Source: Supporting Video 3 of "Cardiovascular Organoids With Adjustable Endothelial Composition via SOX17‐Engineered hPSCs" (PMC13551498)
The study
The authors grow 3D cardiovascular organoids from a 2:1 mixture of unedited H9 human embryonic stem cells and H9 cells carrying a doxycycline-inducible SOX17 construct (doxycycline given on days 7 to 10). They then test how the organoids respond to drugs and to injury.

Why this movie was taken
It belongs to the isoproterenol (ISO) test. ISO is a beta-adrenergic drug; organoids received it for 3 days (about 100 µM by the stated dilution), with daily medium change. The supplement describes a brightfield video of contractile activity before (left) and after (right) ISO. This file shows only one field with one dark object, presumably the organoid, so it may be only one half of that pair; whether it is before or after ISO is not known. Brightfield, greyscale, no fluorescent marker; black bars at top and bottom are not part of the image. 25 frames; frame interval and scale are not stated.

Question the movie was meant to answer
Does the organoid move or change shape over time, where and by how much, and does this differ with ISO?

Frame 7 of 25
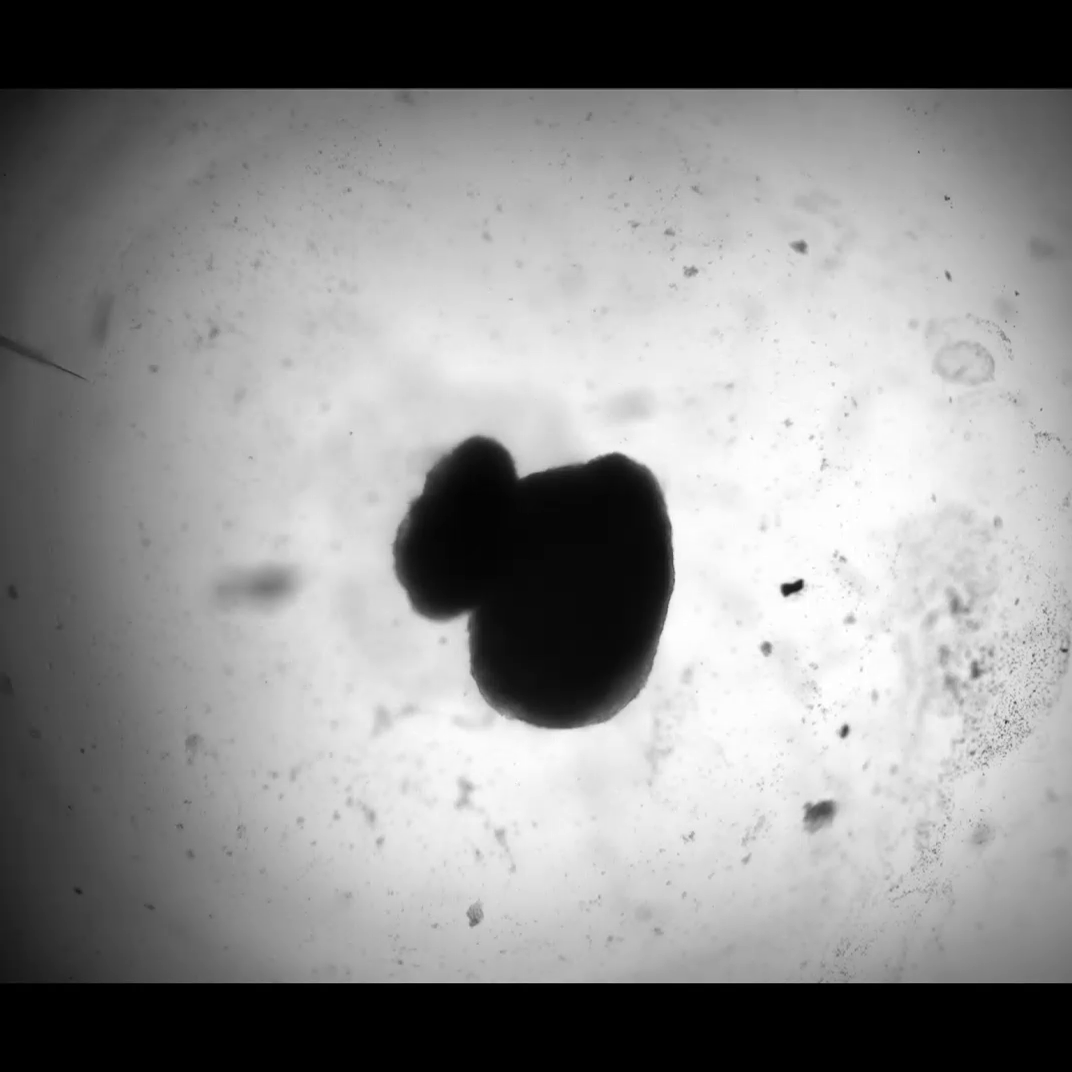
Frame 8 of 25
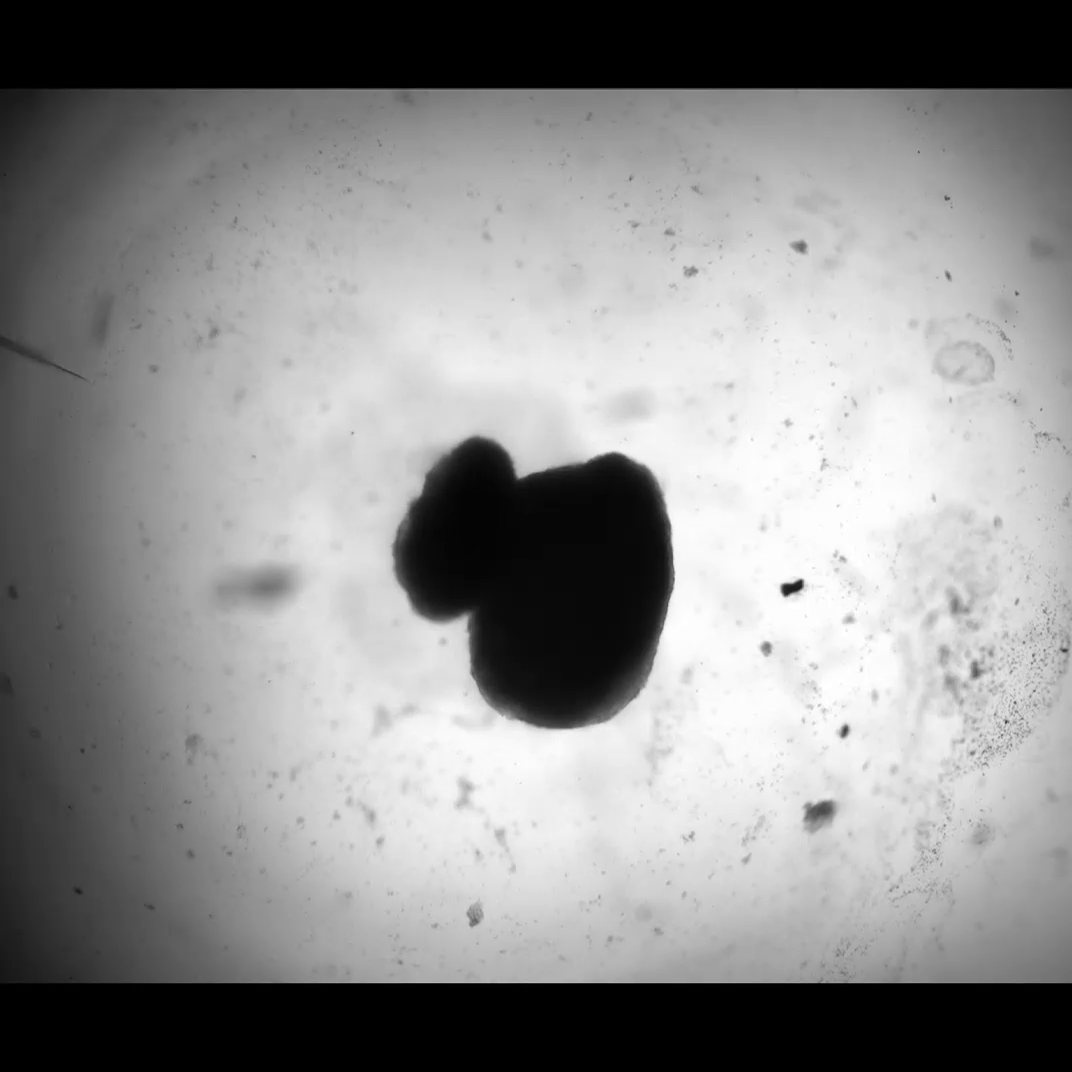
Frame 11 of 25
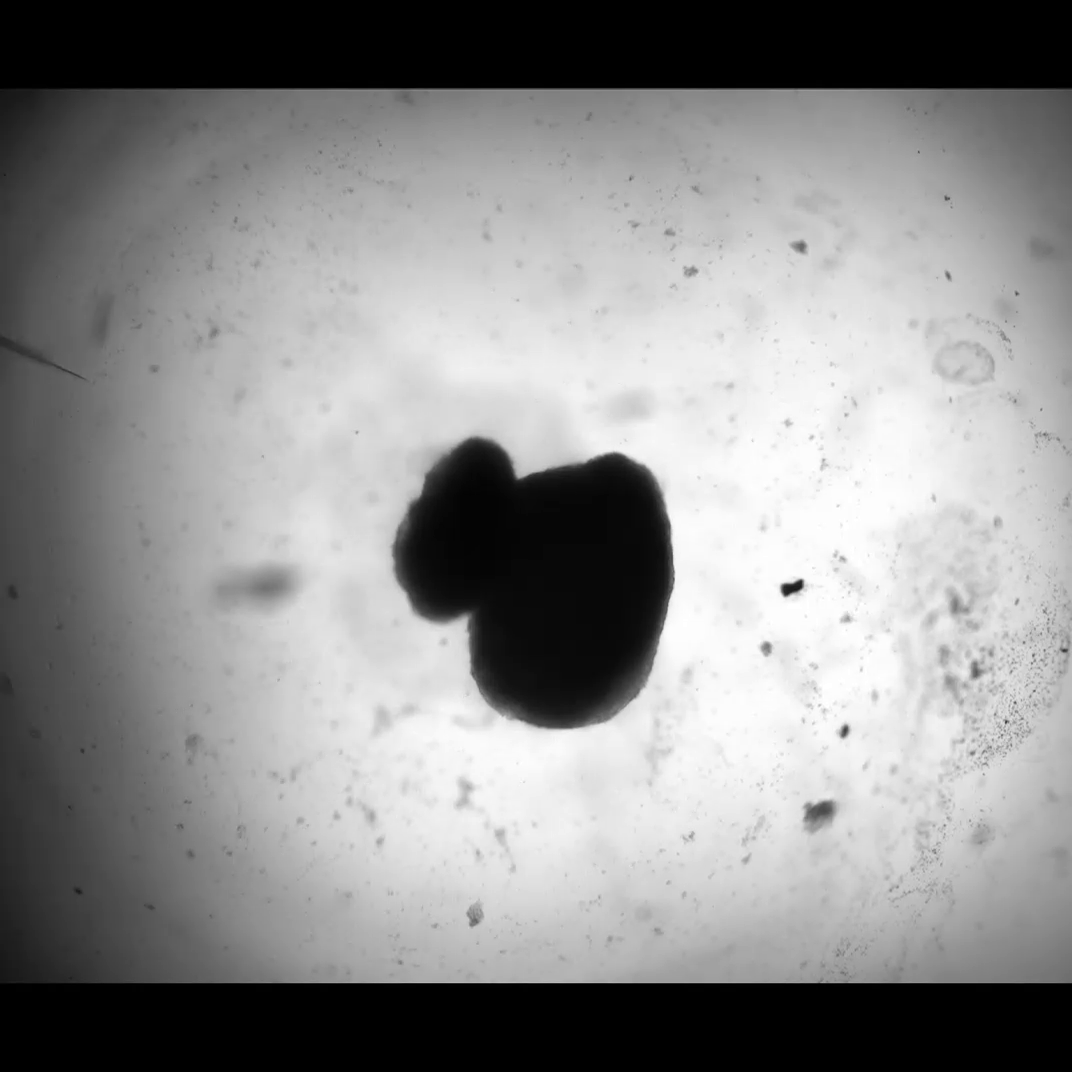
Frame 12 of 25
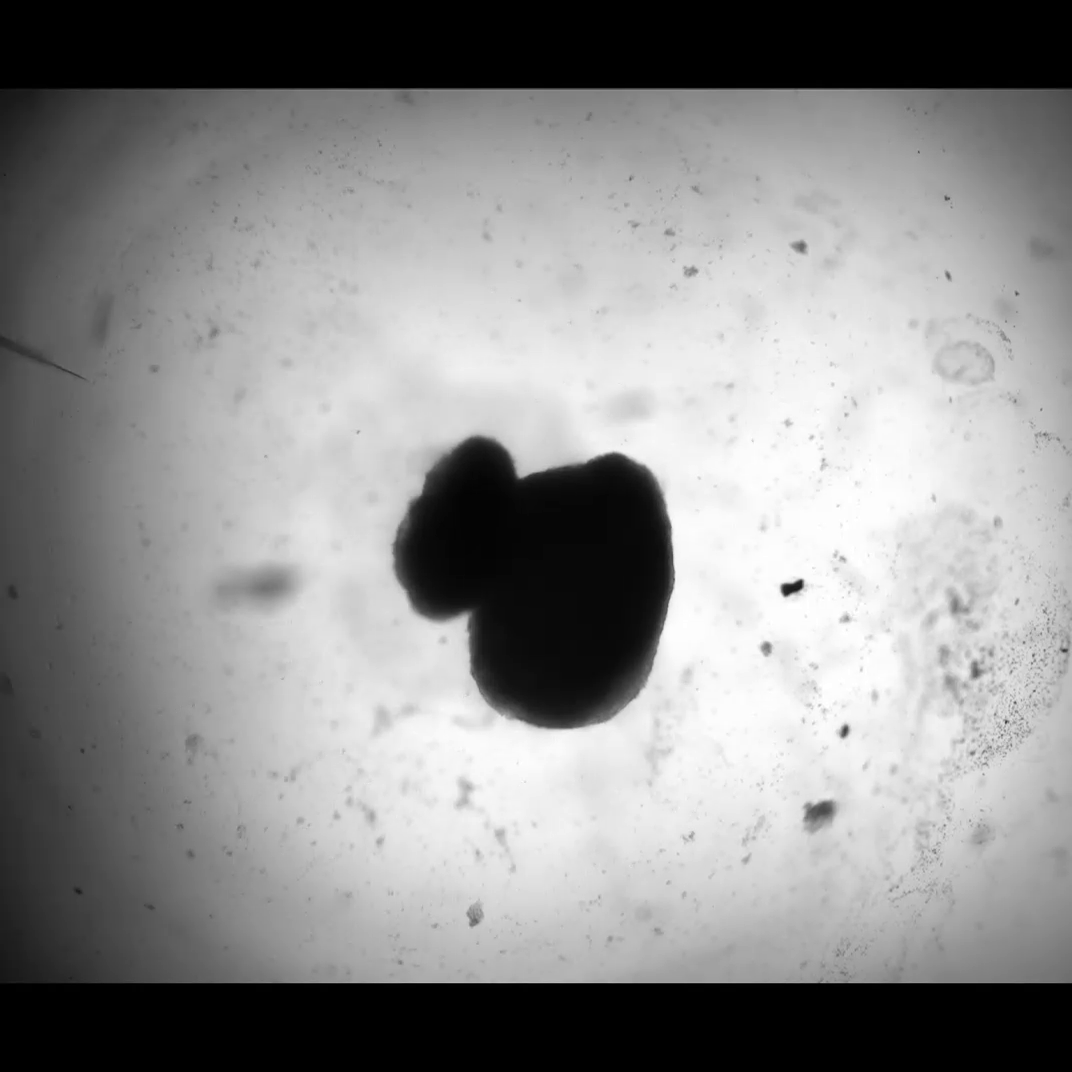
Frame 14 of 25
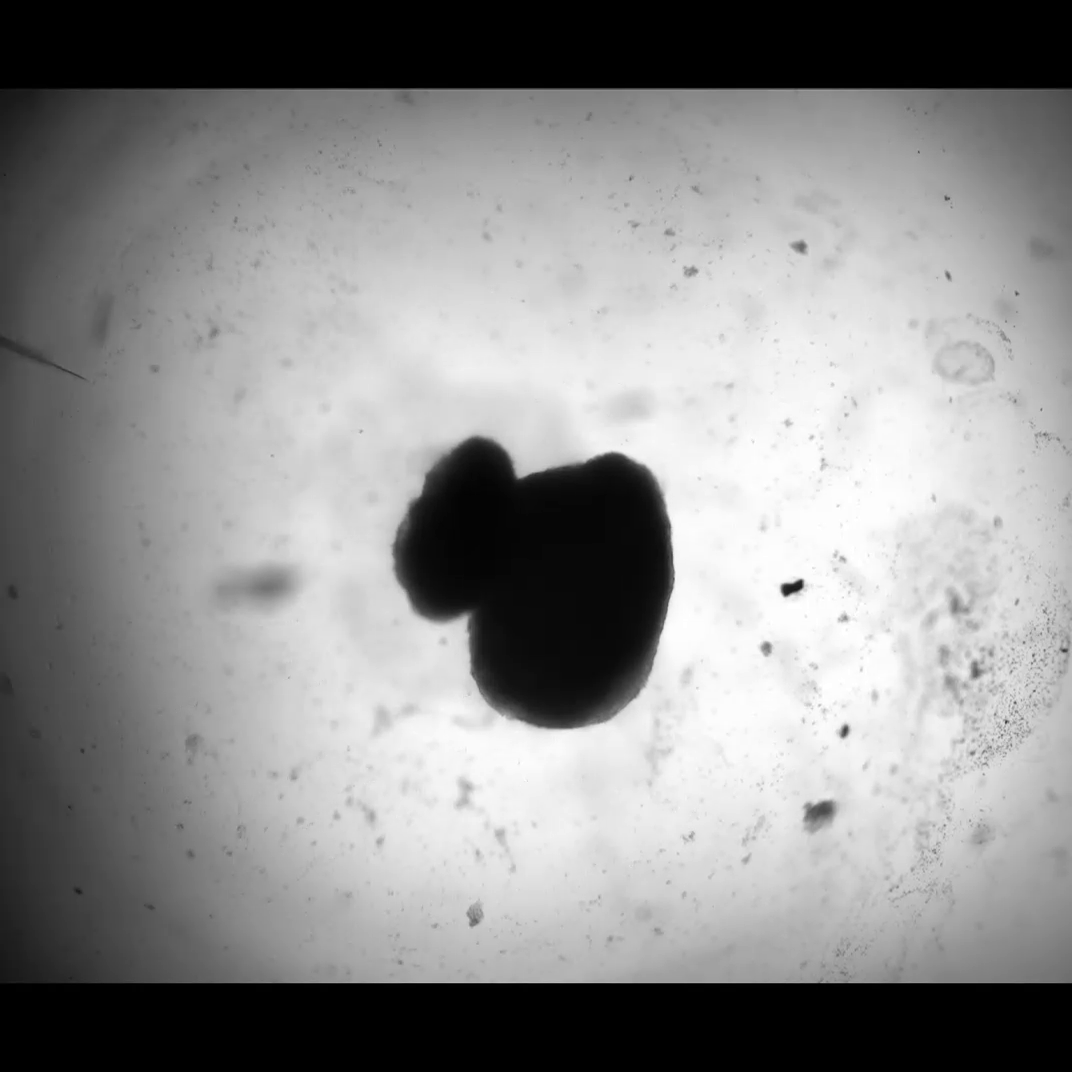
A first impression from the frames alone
Each beat seems to have two mechanically different phases: brief true deformation, then a nearly rigid turn. Seen (frame-by-frame notes): at frames 6, 11 and 17 the large body's shoulder sinks while the smaller lobe tilts outward and down. One frame later the lobe swings toward the large body, its lower edge lifts and the far flank moves outward. Inference: the second phase fits one rigid turn about a low pivot. The first does not, because opposite sides of the organoid both sink, so the upper tissue shortens or flattens toward the base, or tips in depth. The dip may therefore be the best silhouette readout of muscle shortening, while the larger swing may be a mechanical consequence or a second muscle group firing later. Sequential activation of two contractile domains would be notable in an organoid with two lobes. The motions are tiny, so confidence is moderate in the order and low in the cause.

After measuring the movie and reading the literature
Two-lobed heart organoid tilts backward before main twitch
In one two-lobed lab-grown heart organoid, three of four beats clearly begin with the top edge sinking and the small lobe tilting slightly the opposite way to the larger swing that follows; the cause is untested.

The cause of this movement cannot be tested with the files: there is no calcium or voltage signal, depth information or frame interval for this organoid. What follows is motion in one organoid over four beats.

The organoid is a large dark body with a smaller lobe at its upper left and a base that hardly moves. I measured sub-pixel displacement around its outline. Main swings fall at frames 7, 12-13, 18 and 24. In 3 of 4 beats the frame before the swing shows a smaller, distinct movement: shoulder 0.32-0.41 px inward, inner lobe top 0.41-0.51 px inward, lower lobe edge 0.47-0.64 px outward, against 0.06 px noise and still debris. These dip maps correlate 0.84-0.93 with one another. The fourth beat never shows the whole dip; it shows the lower lobe edge moving alone (frame 22), then the shoulder down with the lobe at zero (frame 23), then the swing.

Frame blending would give a weak copy of the swing with the same sign. The lobe moves the opposite way, so blending is excluded.

The mechanical reading is half right. The dip does not fit one rigid motion (R2 0.54-0.61; synthetic rigid controls 0.84-0.93). The swing fits better (0.81-0.88), but its controls reach 0.92-0.95, and the non-rigid motion above control is the same in both phases, 0.12-0.16 px. In the swing the lobe turns 1.4-2.3 times as far as the body, where rigid controls give 0.91-1.11. Both phases therefore deform the outline, in different, repeated patterns. The dip is not shown to be the purer sign of muscle shortening, and tipping in depth cannot be excluded.

The likeliest account is uneven contraction around a flexible neck, perhaps with sequential activation. Several measurements go against the sequential part. Calcium upstrokes in the paper's healthy organoid were almost simultaneous in four regions. In beat 4 the lobe edge moved before the shoulder. During relaxation lobe and body turned equally. Video 4, the only other brightfield movie, has one beat with a similar lobe swing but no coherent counter-tilt before it, although an injected one is readily recovered; only a dip between frames could have been missed. Its outline resembles this organoid mirrored, but it has no label, so no ISO effect can be claimed.

The paper reports only greater beating amplitude after ISO; its figure images could not be opened. The nearest known result is a beat seen spreading across a cardiac organoid in brightfield. What remains new is the signed counter-tilt, in one organoid.

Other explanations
1. One synchronous contraction with a purely mechanical reversal (dish contact, re-seating, change of pivot), about 33%. For: loose body, still base, near-synchronous calcium in Video 1, no counter-tilt in Video 4. Against: must give a repeated sign change without a second active zone; nothing direct.
2. Tipping in depth projected on the silhouette, about 15% as the main cause; some contribution likely. For: the top edges sink together. Against: edge sharpness changes a few percent and not with the beats, a weak test, since a sub-pixel tilt would hardly defocus. It could also mimic residual strain in either phase and cannot be excluded.
3. Codec, frame blending or drift, about 2%. Blending gives a same-sign weak copy; the lobe moves the opposite way and scaling the dip on the swing gives R2 only 0.31-0.36. Nearby debris is still.
4. Tracker bias: measured with synthetic rigid motion; explains part of the swing residual (0.10-0.15 of 0.18-0.22 px) but not the dip or the lobe-to-body ratio.

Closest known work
Nearest: PMC5618030 (opened at passages): brightfield pixel-movement tracking of human cardiac organoids, including 100 uM ISO; the Fig. 1D caption describes a beat that starts at one place, spreads, and ends at the opposite end. Same: regionally ordered motion in brightfield. Left as new: the signed counter-tilt of a lobe before the swing, and the rigid/non-rigid split, in one organoid.
PMC11838751 (opened at passages): 3D activation maps of cardiac organoids; ISO raised mean conduction velocity 5.12 to 6.28 cm/s. Same: sequential activation. Differs: electrical, no motion.
PMC11035500 (opened at passages): highlight of multi-chamber cardioids with coordinated contraction and calcium spread that becomes atrium-led. Differs: designed chambers, no such mechanics.
PMC10965069 and PMC13492994 (opened at passages): strain, asynchrony and heterogeneity in cardiac microbundles. Same: uneven, asynchronous contraction is general. Differs: tethered bundles.

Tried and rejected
Dip as an inverted or blended copy of the swing: rejected. Dip as one rigid motion: rejected against synthetic controls. Swing as fully rigid: rejected too. Two rigid parts on a hinge as a complete account: also short of controls. Dip in Video 4: a counter-tilt scaled to that beat (-2.2 mrad) injected into its frames is recovered at -2.3 to -2.5 mrad with R2 0.94-0.95, and even -1 mrad gives R2 0.88-0.89; the real frame before the swing (12) gives -0.95 mrad with R2 0.17, i.e. no coherent tilt. Its lobe rms there (0.084 px, against 0.02 or less before) shows some other small onset movement. A dip falling between frames is still possible. Area change under 0.06%, uninformative. Edge sharpness: weak test. Beat rate against Video 4: not interpretable without frame intervals. First-pass calcium lags were dominated by slow amplitude changes and replaced by upstroke times.

